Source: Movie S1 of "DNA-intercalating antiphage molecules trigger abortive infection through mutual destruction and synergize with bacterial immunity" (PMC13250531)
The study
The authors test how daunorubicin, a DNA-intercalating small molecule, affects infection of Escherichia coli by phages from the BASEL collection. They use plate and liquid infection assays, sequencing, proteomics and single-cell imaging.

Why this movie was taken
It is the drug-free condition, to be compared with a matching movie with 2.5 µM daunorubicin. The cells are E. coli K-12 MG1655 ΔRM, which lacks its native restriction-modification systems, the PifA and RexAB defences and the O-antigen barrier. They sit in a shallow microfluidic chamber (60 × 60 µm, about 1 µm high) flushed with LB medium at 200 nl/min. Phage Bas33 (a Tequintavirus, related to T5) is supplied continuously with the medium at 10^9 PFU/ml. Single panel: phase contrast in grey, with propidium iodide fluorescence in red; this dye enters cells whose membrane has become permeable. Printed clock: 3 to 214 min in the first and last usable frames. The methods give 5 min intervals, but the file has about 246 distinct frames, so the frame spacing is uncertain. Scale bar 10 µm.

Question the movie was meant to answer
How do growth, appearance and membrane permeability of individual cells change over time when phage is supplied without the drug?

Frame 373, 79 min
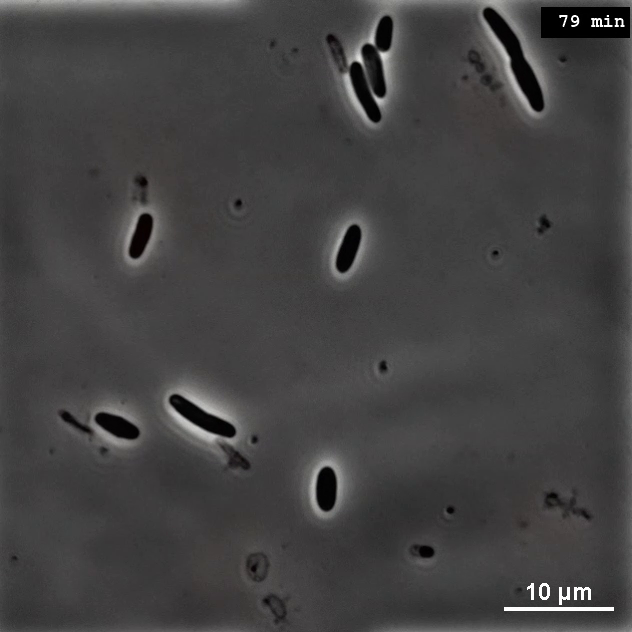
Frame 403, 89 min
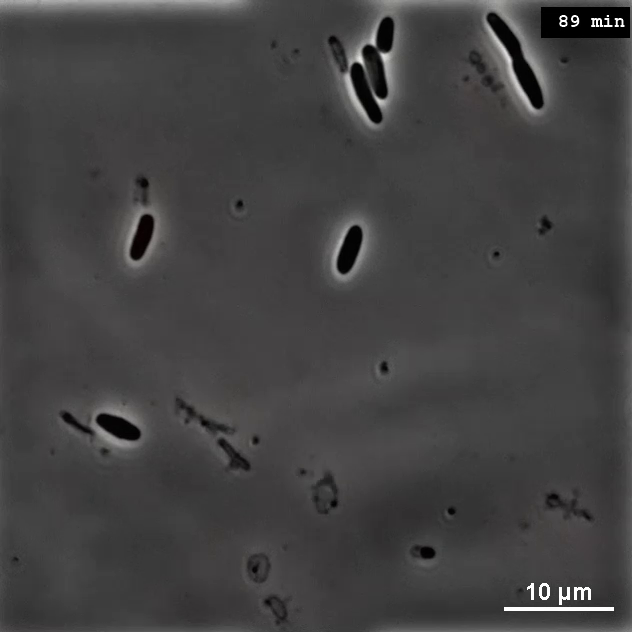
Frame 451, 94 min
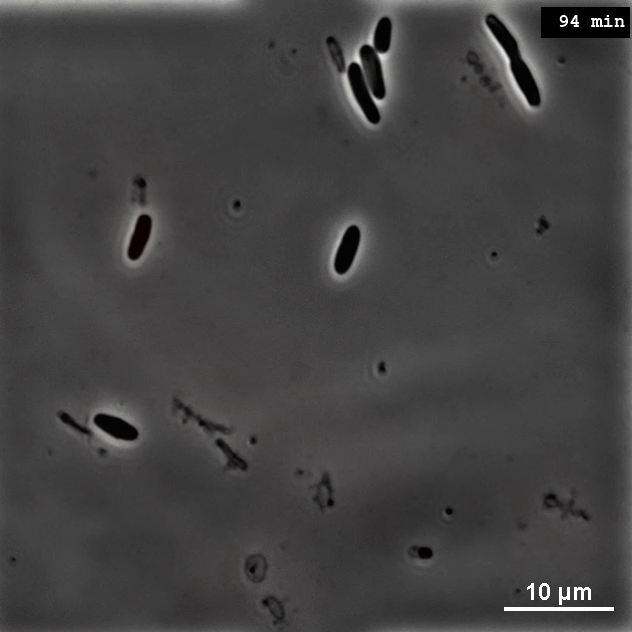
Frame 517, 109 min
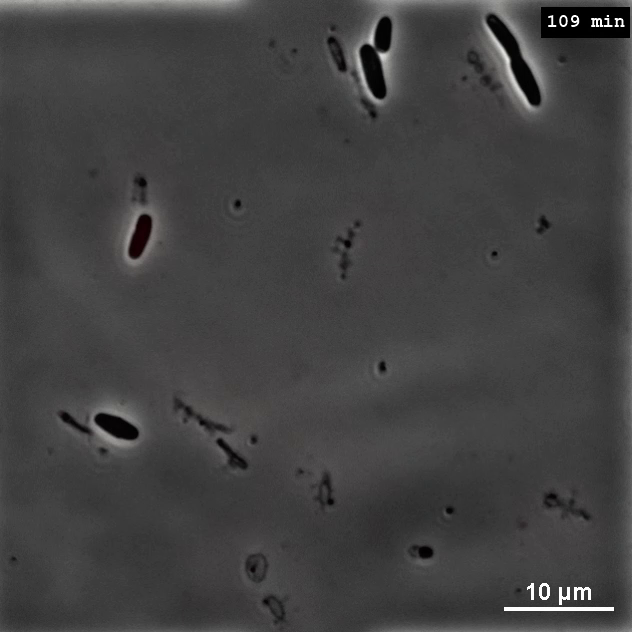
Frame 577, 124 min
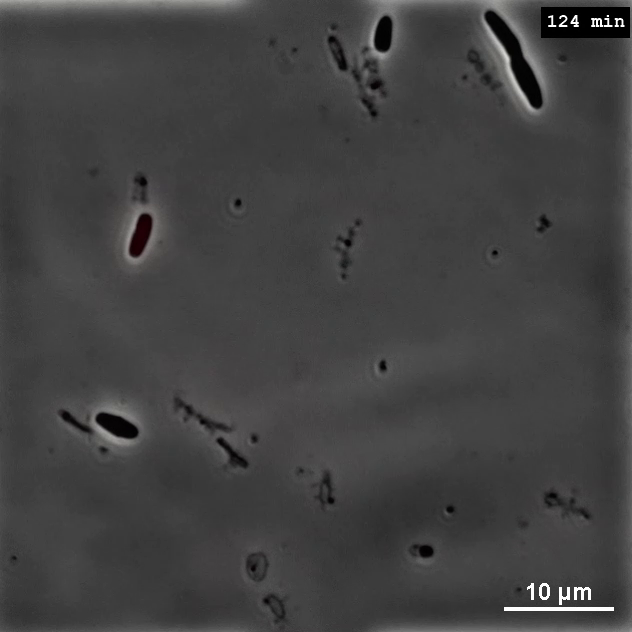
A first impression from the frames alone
A growth-arrested host deflates by about a quarter of its area, then refills to its former size and stops, while excluding propidium iodide. Seen: the rod shrinks from about 10.5 to 8.9 µm between 79 and 99 min, becoming notched and streaked, and is back near 10.5 µm by about 134 min. It then holds that size until about 179 min. It takes up no visible dye during this cycle, and other dense cells do not follow. Established: DNA entry by T5 can cause potassium efflux and a transient loss of membrane potential. Inference: turgor was lost and restored behind an inner membrane that stayed closed to the dye or resealed, perhaps after a late burst of phage adsorption or an aborted injection. Stopping at the old size points to refilling of an existing wall and not to new growth. The second shrinkage, at 179-184 min, comes with dye entry and so looks like a different, irreversible event.

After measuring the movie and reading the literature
One phage-exposed bacterium deflates, then refills completely
In a chamber where phage was killing bacteria, one long cell lost about a quarter of its outline area in 20 minutes, pulled away from its wall as if losing water, and swelled back to its earlier size over 35 minutes, for reasons that the movie cannot show.

What could not be tested comes first. No phage-free movie and no second drug-free movie are available, and nothing here reports voltage, ions, wall synthesis or infection of this cell. The finding is one event: 1 of 11 intact objects in the main movie, while the other ten dip by 0-6%.

The event itself is clear. A long, constricted E. coli rod has almost stopped growing by 79 min, at 13.2 µm2 and 10.5 µm. By 99 min it has shrunk to 9.9 µm2 and 8.9 µm; by 134 min it is back to 13.1 µm2 and 10.5 µm, and stays so until 179 min. Three thresholds agree, and both halves take part. The file holds only 42-43 real time points, but about eleven cover the cycle.

Focus or tilt is unlikely: the chamber is about 1 µm high, and reference cells keep their contrast. A speck beside the rod does fade, but one way only.

The change resembles plasmolysis, in which contents shrink from the wall as water leaves. Bright gaps open at the poles, waist and flank, then close. The phase halo rises as the rod shrinks (170 to 196) and returns on refilling (167). Two leak-like cases look different: the rod's later shrinkage has almost no halo rise, and a drug-movie cell that shrinks while taking up dye shows a falling halo. That drug cell also counts against me: it slowly re-expands although full of dye, so swelling back is not by itself proof of life. Its course takes over two hours and its halo never recovers.

Refilling of an existing wall behind a working osmotic barrier is therefore the best reading, by inference. Dye exclusion adds little, because this phage destroys host DNA, the dye's target. The first reader also had dye entry beginning with the second shrinkage; it starts 15-20 min earlier.

The trigger is unknown. Other cells do not share the change. Four cells vanish in the same window, but earlier and closer bursts had no effect. T5 can open a channel on binding its receptor, but it also blocks later infection.

The paper does not report the event: Fig. 2C omits this cell, Fig. S2D averages cells, and Fig. 3F shows other cells. The nearest known result is recovery from sucrose shock. What is left as new is a single slow cycle without a shared shock in a phage-exposed cell; its cause is untested.

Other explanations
1) Focus or tilt (about 3%). Two reference cells and a particle change little in edge contrast at 79-134 min. Tilt would need a rise of about 5.6 µm in a chamber about 1.03 µm high. Against me: the speck beside the rod does fade, but only one way. The rod's polar streaks at 23-38 min vanish at 45 min together with a change in that speck (32 to 6), so they are not counted.
2) Chamber-wide osmotic or temperature change (about 5%): the other dense cells do not shrink; arrested or dying cells might respond less.
3) Material from bursting neighbours (about 10%): four cells vanish in the 84, 89 and 99 min frames, the same window; but the adjacent cell burst by 54 min, and others at 45-64 min, without effect.
4) Regrowth instead of refilling (about 5%): it stops at the old length for 45 min; no wall label exists.
5) Leak of cytoplasm, then passive swelling (about 10%): the drug cell shows this can happen, but with dye entry and falling halo.
6) Trigger unrelated to phage (about 30%): not excluded without a phage-free movie.

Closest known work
NEAREST, PMC3325977 (opened): E. coli under sucrose shock shrinks, plasmolyses mainly at the poles, may look hour-glass shaped, and regains volume in 15-20 min plus a slower phase. Same: shape, polar gaps, refilling in steps. Different, and what is left as new: no shock was imposed that other cells felt, loss took about 20 min and not seconds, and the cell was exposed to phage.
PMC3869158 (opened): channel-deficient E. coli under down-shock; some leak GFP, stay phase dark and may reseal. No deflate-refill cycle.
PMC10038345 (opened): T5 tail tip forms a transmembrane channel in a nanodisc; a possible leak route, no cell volume data.
PMC9586334 (opened): T5 Llp blocks later infection through FhuA; speaks against late adsorption if Bas33 has an equivalent (inference).
PMC3871697 (opened): T5 DNA ejection in model membranes; keyword passages held nothing on cellular potassium.
PMC10703435 (opened): E. coli and phage in droplets; keyword passages held no cell shrinkage.
PMC8386018 (abstract only): polar plasmolysis in E. coli envelope mutants.
Potassium efflux on T5 entry is established knowledge; no primary paper on it was opened.

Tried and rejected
Frame repeats as extra samples. Polar streaks at 23-38 min as an earlier plasmolysis (end at a focus change). Bright streaks in drug-movie cells as repeats: (439,526) keeps its length at 3.5-3.6 µm and (259,606) its outline. Drug-movie dip of 21-25% at (329,344): cells merging and splitting in the mask; with splits set aside its area is steady. Drug-movie cell (401,573) as a repeat: real shrinkage and slow re-expansion, but with dye entry and falling halo. Dye entry starting together with the second shrinkage (it starts earlier). My first statement that no cell in the drug movie shows a true dip was too strong and is withdrawn.

